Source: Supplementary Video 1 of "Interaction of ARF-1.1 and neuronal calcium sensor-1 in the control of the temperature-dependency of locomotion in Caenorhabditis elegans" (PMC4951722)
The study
The authors raise the temperature of Caenorhabditis elegans swimming in liquid, follow the thrashing of individual worms, and test whether the neuronal calcium sensor NCS-1 and its candidate target proteins affect the response.

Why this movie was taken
It illustrates the temperature-dependent locomotion assay on a group of worms. The text cites it when describing wild-type (N2) worms; the caption itself gives no genotype, so wild type is likely but not certain. In the assay, about five 1- to 2-day-old worms are placed in a 150 µl drop of Dent's solution on a 35 mm petri dish lid over a Peltier heating plate. After 5 min near 20 °C the drop is heated to 27 °C in 1–2 min, then to about 28.5 °C over 1 min, and held there. One thrash is one sinusoidal body movement. Single view with no fluorescent marker described; worms look pale on a dark background. No clock, temperature readout or scale bar is seen in the first and last frames; playback speed and the stage of heating at the start are not stated.

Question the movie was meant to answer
How does the movement of individual worms behave over time at an elevated temperature, and how alike are the worms?

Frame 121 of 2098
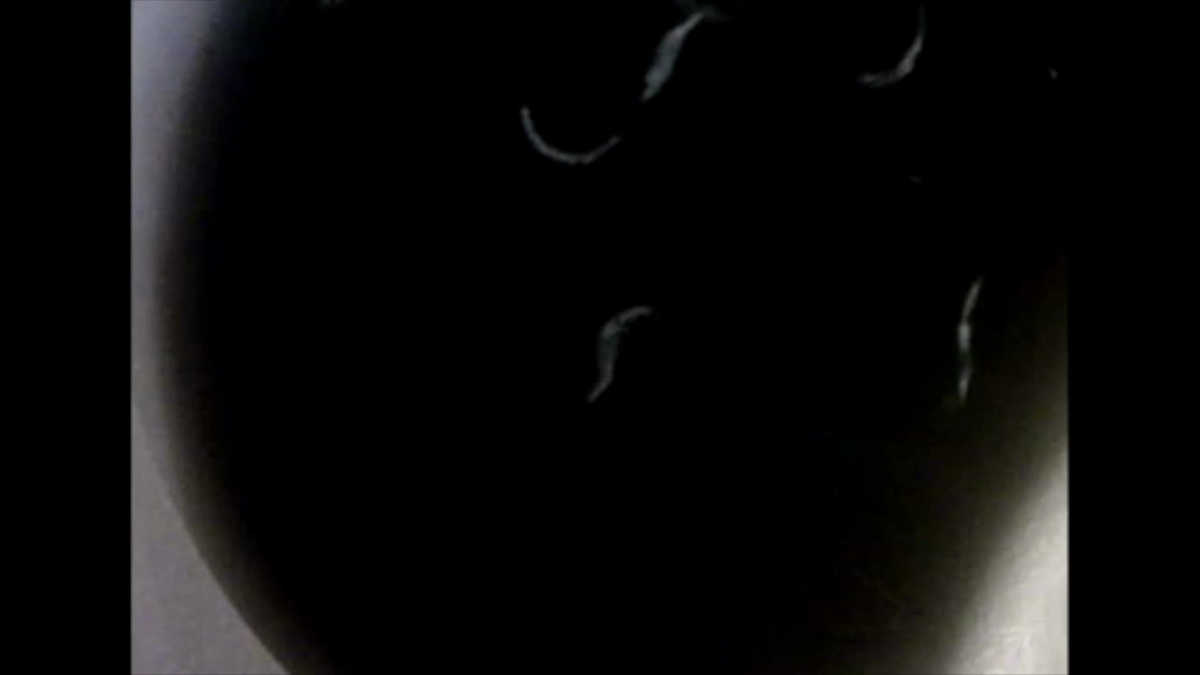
At least five young adult *C. elegans* share a drop of liquid, each driven by its own motor circuit. An opening card reads "Start of assay - normal motility, 0:00-0:10 minutes", so these worms are the baseline, before heating in the described protocol and probably near 20 °C. From other work, cholinergic motor neurons excite the body-wall muscle on one side while GABAergic neurons relax the opposite side; stretch feedback and premotor interneurons keep the bends alternating, so in liquid a worm whips between C shapes about once or twice per second. Heat should speed channel gating, transmitter release and muscle contraction, while thermosensory neurons such as AFD report the warming. NCS-1, a neuronal calcium sensor that acts in AFD's partner interneuron AIY, could link calcium to these outputs. The experiment asks whether warming to about 28.5 °C makes thrashing faster, slower or intermittent, and whether worms sharing the same drop respond alike.

Here the worms are caught in different postures: one in a smooth C, one curved near the drop's upper part, one nearly straight close to the edge, and two with broadened, smeared bodies. The smears probably mean those two swept sideways during the exposure, so they are likely thrashing. The sharply outlined C could be a worm at the turning point of a stroke or one that has paused; a single frame cannot separate these. The mixed postures fit worms running independent rhythms.

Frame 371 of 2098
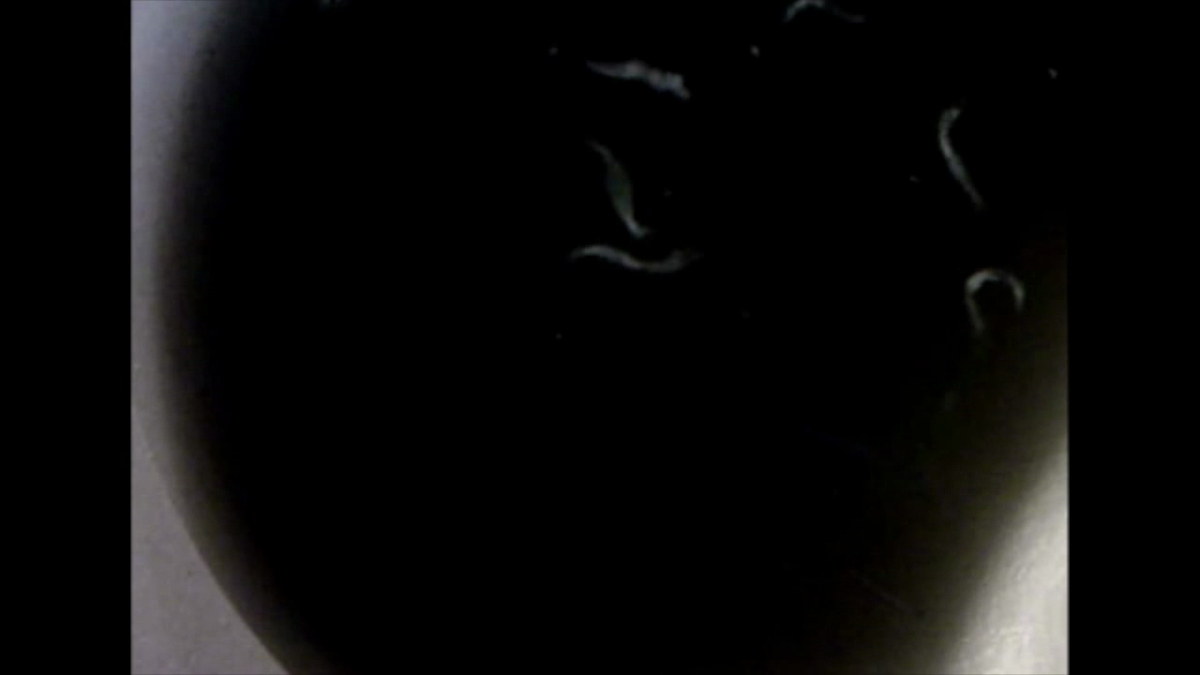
The worms' motor circuits run the baseline rhythm, uncoordinated with one another. Taking the card's ten seconds as the clip length (about 32 frames per second), the central worm, the thick worm above it and the one toward the drop's upper edge each complete roughly 1.5 to 2 full strokes per second, the usual range for swimming.

Two worms depart from this. The one seen in a sharp C keeps that bend for about a second, then opens and curls to the same side again about once per second, only briefly straightening in between. Its first posture was therefore a held bend, perhaps a turn, longer than a neighbour's whole stroke.

The worm nearest the drop's edge at first thrashes at nearly two strokes per second but with shallow bends, so its rhythm generator is running. It then lies almost straight for about a second, and afterwards changes to deep bends held for a second or more on one side, then the other. This looks like one animal moving between motor states before any heating. Several neighbours also pass through tight curls or rings, meaning muscle on one side shortens along most of the body; since this is the baseline, heat is not needed to explain them.

A further worm swims in and out at the top margin, so the drop holds at least six.

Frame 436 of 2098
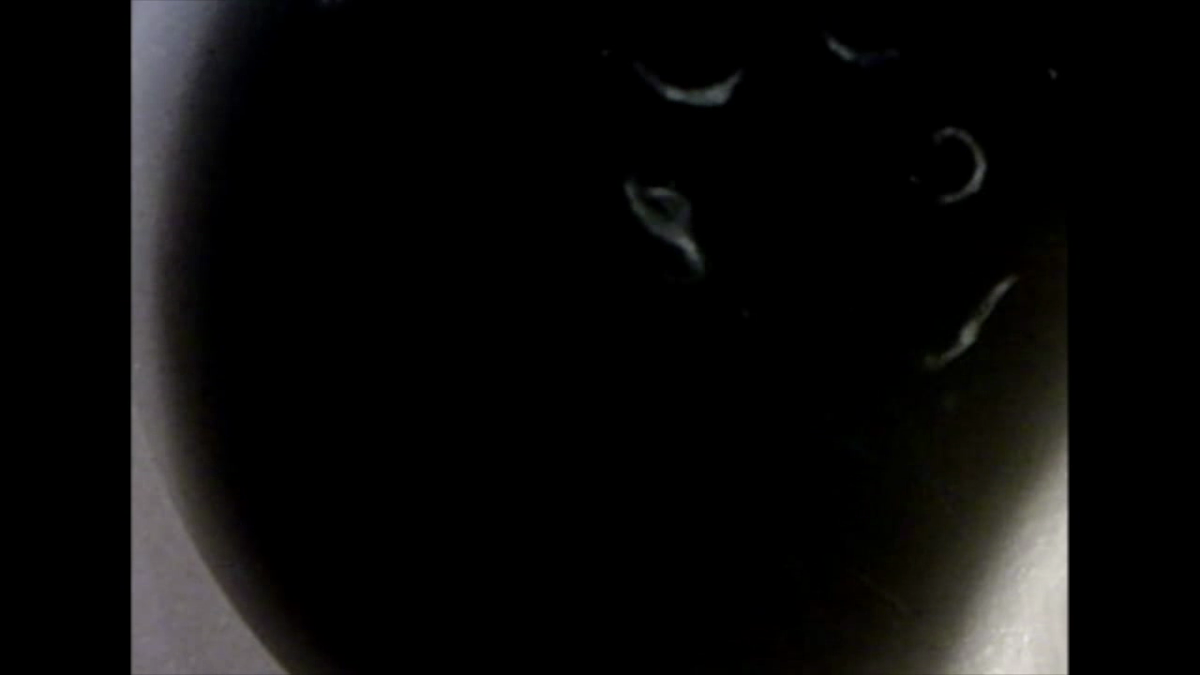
The motor circuits of most worms keep alternating dorsal and ventral bends, while the worm nearest the drop's edge returns to shallow movement. Its hook unwinds, it flexes to each side once more, and it then lies almost straight for nearly a second at the end of the clip. After its earlier straight spell and slow deep bends, this again suggests an intermittent motor drive, with its body-wall muscles receiving little alternating excitation for a moment. Because the clip is labelled normal motility at the start of the assay, this lapse is probably ordinary variation, not an effect of heat.

Its neighbour farther into the drop switches sides every few tenths of a second and briefly holds a C, so the contracting muscle keeps changing and the rhythm generator is still running. The uppermost worms likewise move between arch, U and straight.

The two central worms converge and cross, yet at least one still curls into a ring. If they truly touch, rather than overlap at different depths, any input from their touch neurons has not visibly stopped them from bending.

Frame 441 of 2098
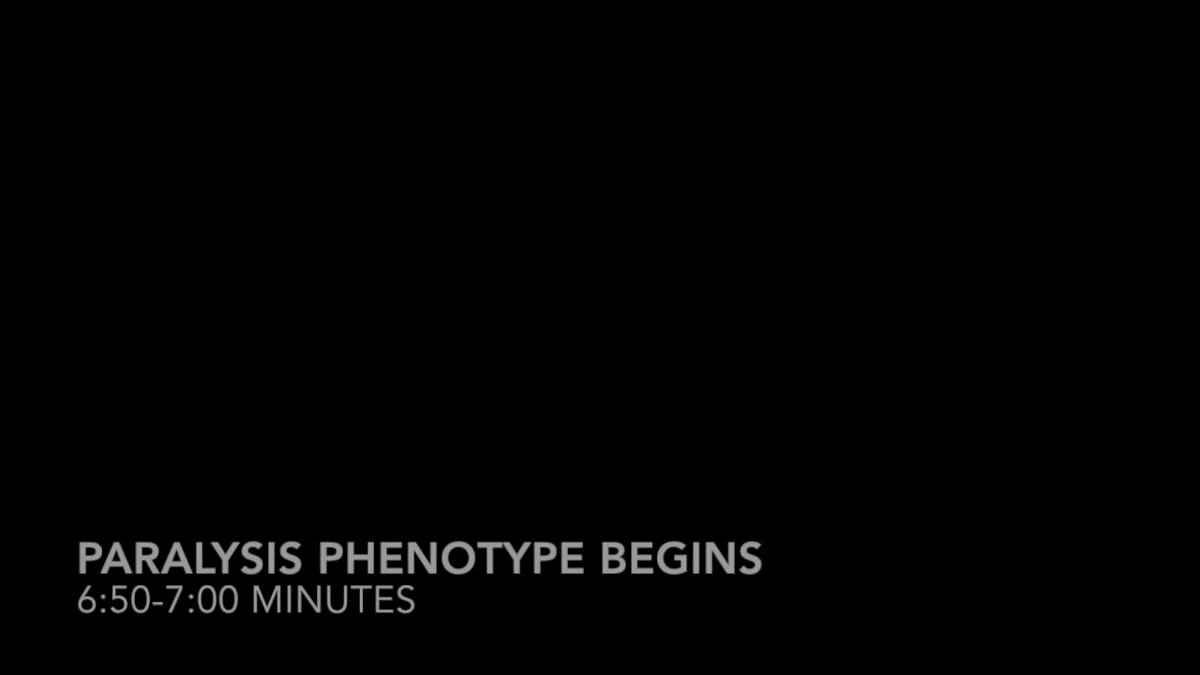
No worm is visible in this interval: the film cuts to a title card reading "Paralysis phenotype begins, 6:50-7:00 minutes". The loss of movement is therefore the authors' label for what follows, not something seen yet. The first clip was labelled 0:00-0:10, so nearly seven minutes of recording are skipped. If the clock's zero is also the start of the 5 min near 20 °C, the next footage falls close to arrival at 27 °C or on the climb to 28.5 °C, so heat would be stopping worms within a minute or two of warming.

So fast an onset would probably reflect a change in excitability rather than tissue damage: warmed channels and synapses could push premotor interneurons or motor neurons out of their alternating rhythm, or muscle could stop responding. Limp, straight bodies would suggest lost drive, while fixed bends would suggest sustained contraction. The straight spells of the worm near the drop's edge came at the start of the assay, long before this onset, so they are more likely ordinary pauses than early failure. The cut also breaks each worm's identity.

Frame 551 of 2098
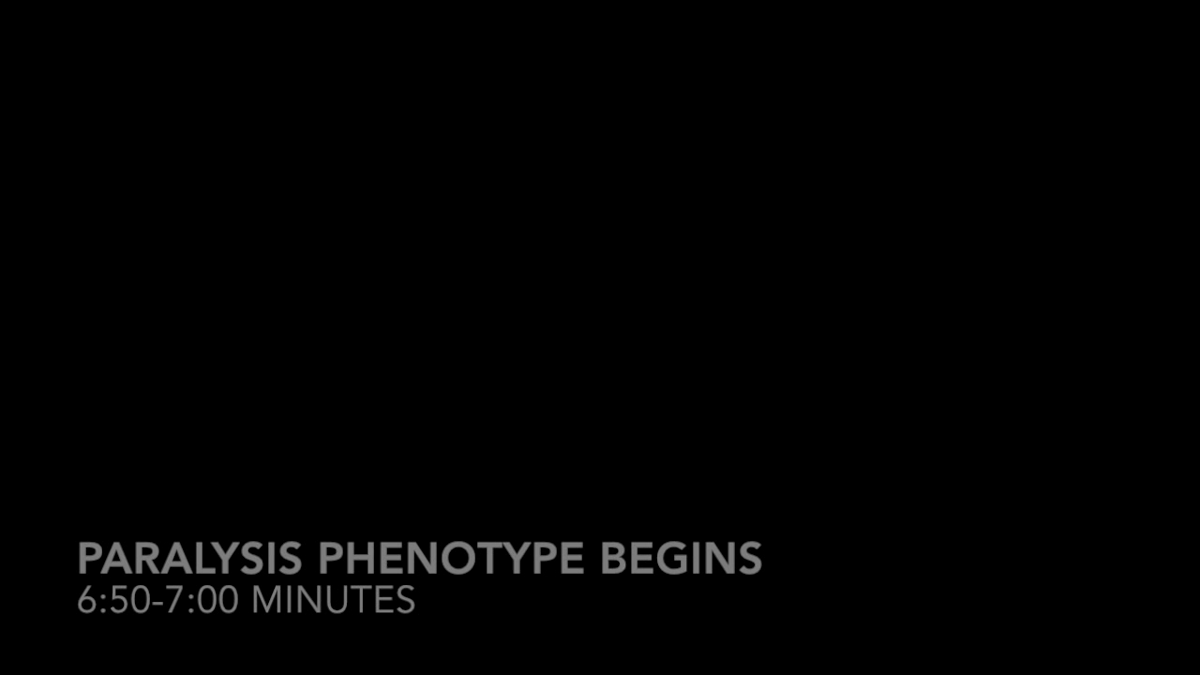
No worm is on screen in this interval, only the same title card, so nothing new can be read about the worms' nerves or muscles, and the paralysis remains the authors' label. The ten-second range on the card may simply be the stretch of recording shown next, so it need not mean that every worm stops within those ten seconds.

"Begins" leaves room for worms to fail one at a time. If they stop at scattered moments in the same warm drop, differences in each animal's own circuit would probably be setting the moment. If they stop together, a shared temperature threshold would be more likely. Whether a stopped worm later resumes matters too: recovery while the drop is still warm would point to a reversible lapse in motor drive, not lasting damage.

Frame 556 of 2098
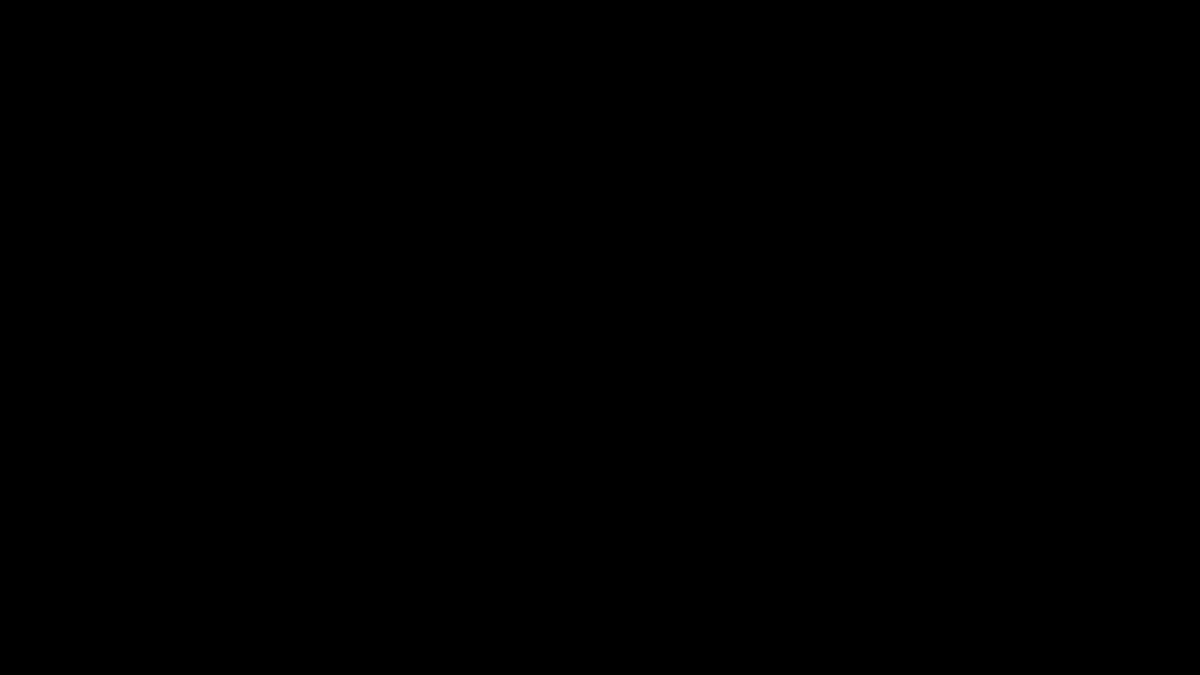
No worm is visible here: the title card has faded to black, so this interval gives no evidence about whether the animals' nerves and muscles are still driving thrashing. The darkness is an editing break, not a stop in movement, and paralysis remains the authors' label.

When the worms return, a still body alone will not show where the motor pathway fails. If a worm's head keeps bending while its midbody and tail stay still, the fault would probably lie in the body's motor neurons or in the spread of the bending wave, since head muscles have partly separate motor neurons. If the whole worm stops at once, a shared cause would be more likely, such as a command to pause or a general loss of nerve or muscle excitability.

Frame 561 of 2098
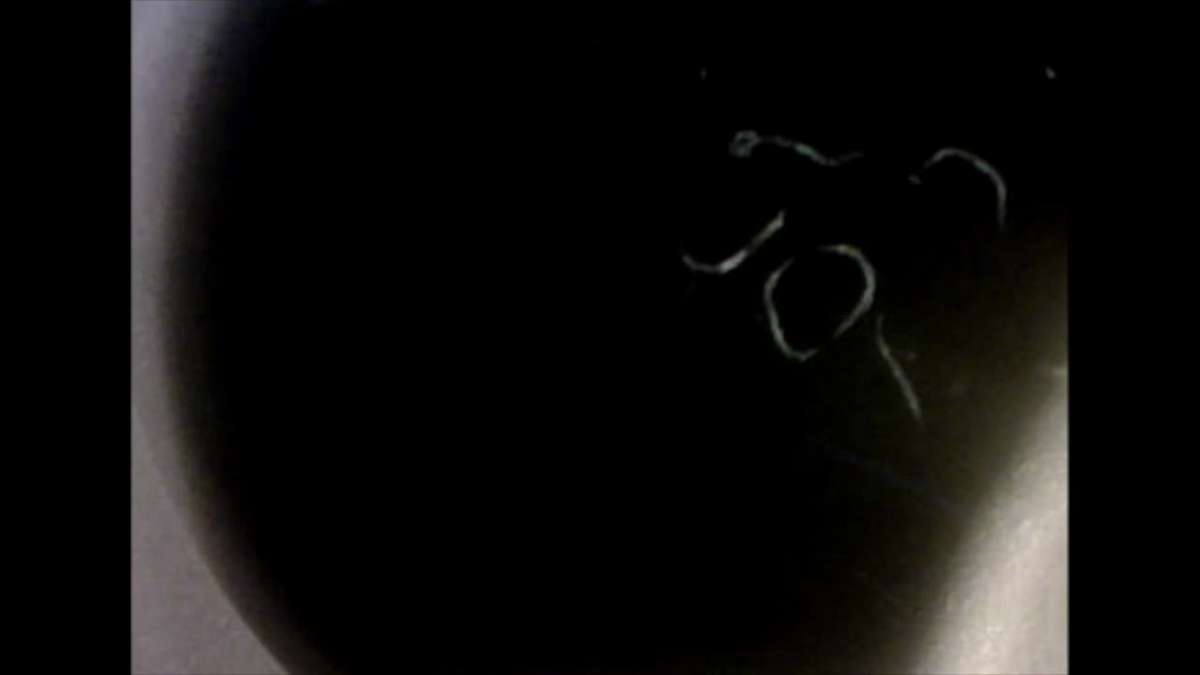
The worms return with their bodies in different states of bending, so if paralysis is starting, it has not put them all into one shared posture. Two central worms each hold a C, facing each other to form a near-ring. Each arc is about as long as a neighbouring worm, so this is probably two animals, making six in full view; something pale at the drop's lit edge could be the tip of another. Two others are arched or hooked, and the thin worm below the near-ring is almost straight. Bent bodies mean that muscle on one side is shortened, which argues against every worm having gone limp.

The uppermost worm carries a small ring at one end, with shallow waves along the rest. A tight curl of the head or tail could give this, but its body without the ring is already nearly as long as a neighbour, so the ring is more likely debris stuck to its tip.

The outlines are sharp, unlike the earlier smeared sweeps, which fits slow or stopped thrashing. But the visible footage lasts only a few frames, too short to tell a held bend from a stroke's turning point.

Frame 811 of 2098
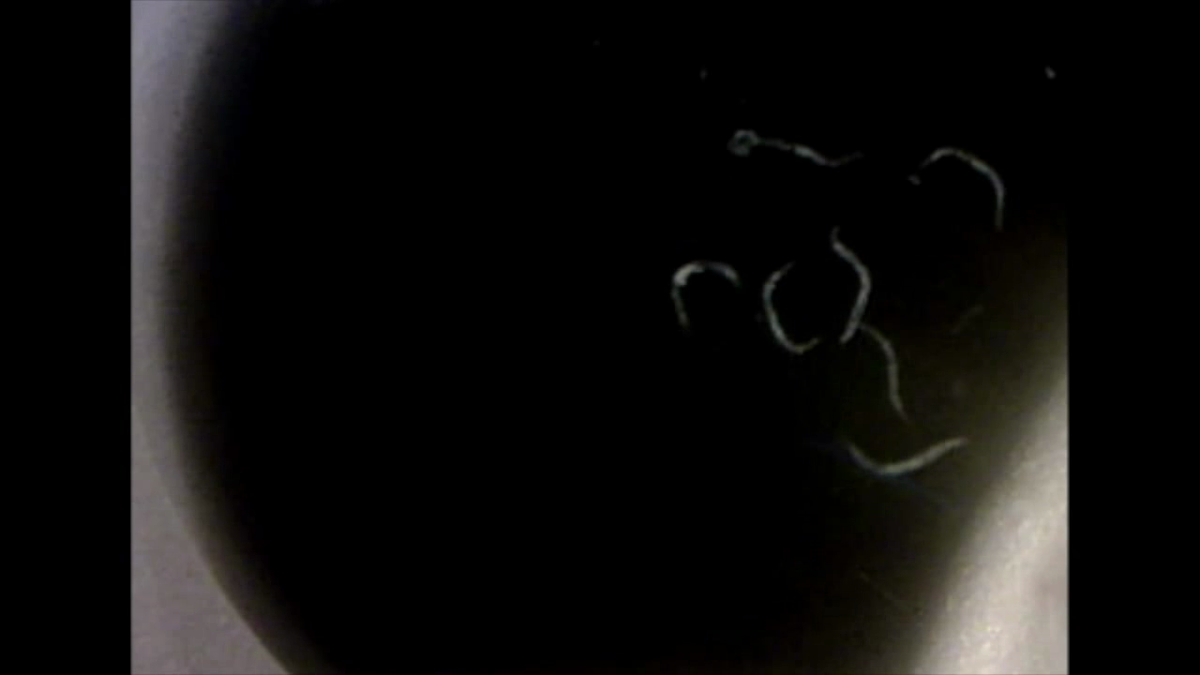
The worms now differ sharply: some motor circuits have stopped while another in the same drop thrashes at the baseline rate. Three worms keep exactly one posture throughout, about eight seconds: the uppermost worm with the ring at its tip, the arched worm beside it and one C of the near-ring. The other C slowly unrolls into a shallow S, confirming that the ring was two animals. The thin worm below stays almost straight, then bends more clearly soon after a neighbour sweeps against its end, which could be a weak response or a push. Both look nearly stopped.

The hooked worm is slowed rather than spared. It takes about three seconds over its first deep bend to one side and back, then makes some quicker, mostly shallower reversals. By contrast, a seventh worm swims in from the drop's edge at nearly two strokes per second with deep, side-switching bends, much as the worms did at the start of the assay.

Stopped, slowed and normal worms thus coexist. The stopped worms keep different bends, as if the rhythm froze in whatever phase it had reached, probably with some muscle tone remaining. Such mixed states favour individual differences in circuit excitability over one sharp shared threshold, although local temperature could vary.

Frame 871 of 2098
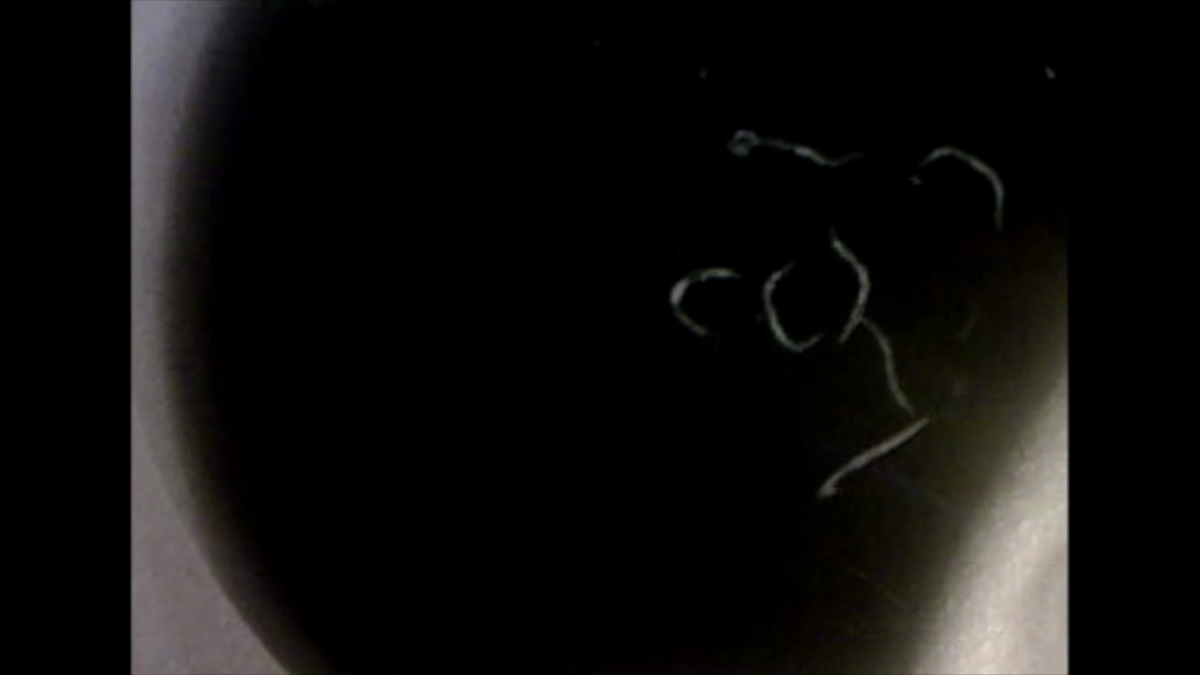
Five of the seven worms now show almost no motor output, and the two still bending have lost full alternation. The uppermost, arched, C-shaped and unrolled S-shaped worms all hold their postures, and the thin worm below them shifts only slightly. Their circuits or muscles have probably settled into a steady state, although the movie cannot show which has failed.

The hooked worm opens to straight or a slight S and curls back toward the same side, twice in about two seconds, without a strong bend to the opposite side. One muscle side seems to receive most of the drive.

The seventh worm changes most. Having thrashed at nearly two strokes per second until now, it tightens into a deep arch and holds it for over half a second, straightens, arches again toward the same side and then lies almost straight with one tip hooked. It makes no full bend the other way after the first moments, so its alternation is slowing and becoming one-sided. This may be paralysis taking hold in an animal that had escaped it, or only a pause or turn. It comes to lie against or over the thin worm's end without visibly rousing it, so any contact did not restart thrashing.

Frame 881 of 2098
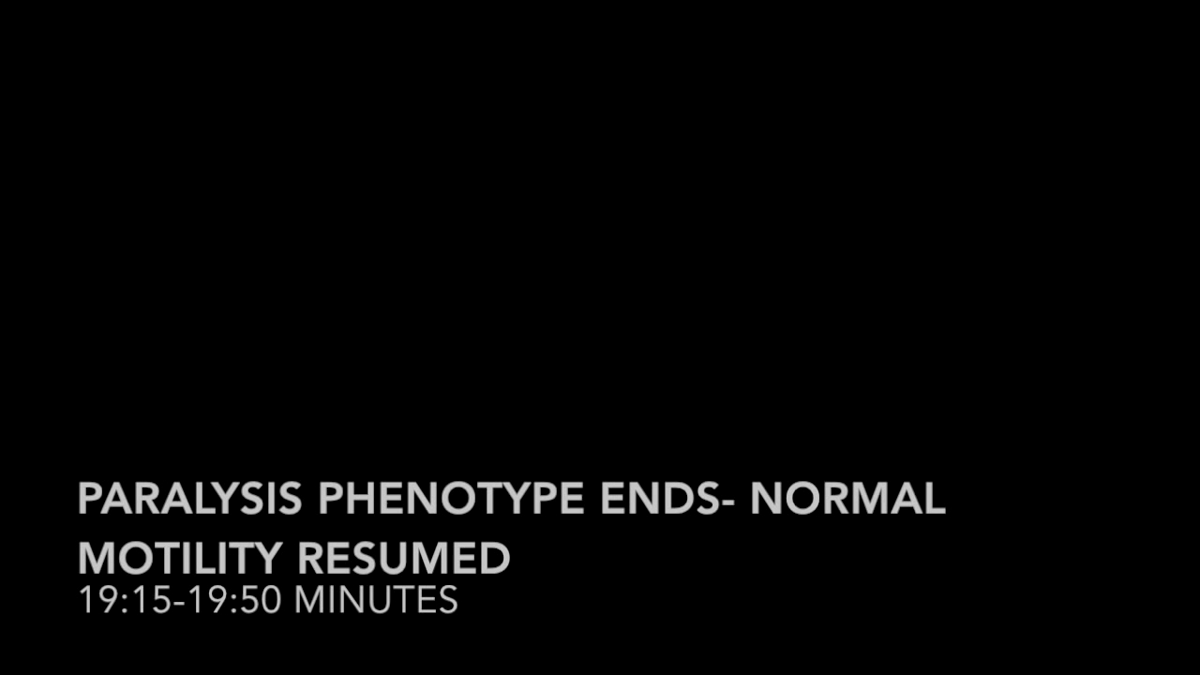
No worm is visible here: a title card reads "Paralysis phenotype ends - normal motility resumed, 19:15-19:50 minutes", so recovery is the authors' label until the worms return. If the ranges give the length of each clip, the roughly 310 frames of paralysis footage would span about ten seconds. The still worms would then have held their bends through what would normally be ten or more strokes, too long for a stroke's turning point.

The cards put onset and recovery about twelve minutes apart, with the middle unseen. Full recovery would argue against dead neurons or torn muscle and favour a reversible block of motor output. If the drop stayed near 28.5 °C, as the assay describes, the circuit probably adapted, perhaps through channel inactivation, synaptic adjustment or calcium-dependent signalling. If it was cooled, excitability may simply have returned with temperature. NCS-1's part cannot be judged from this movie.

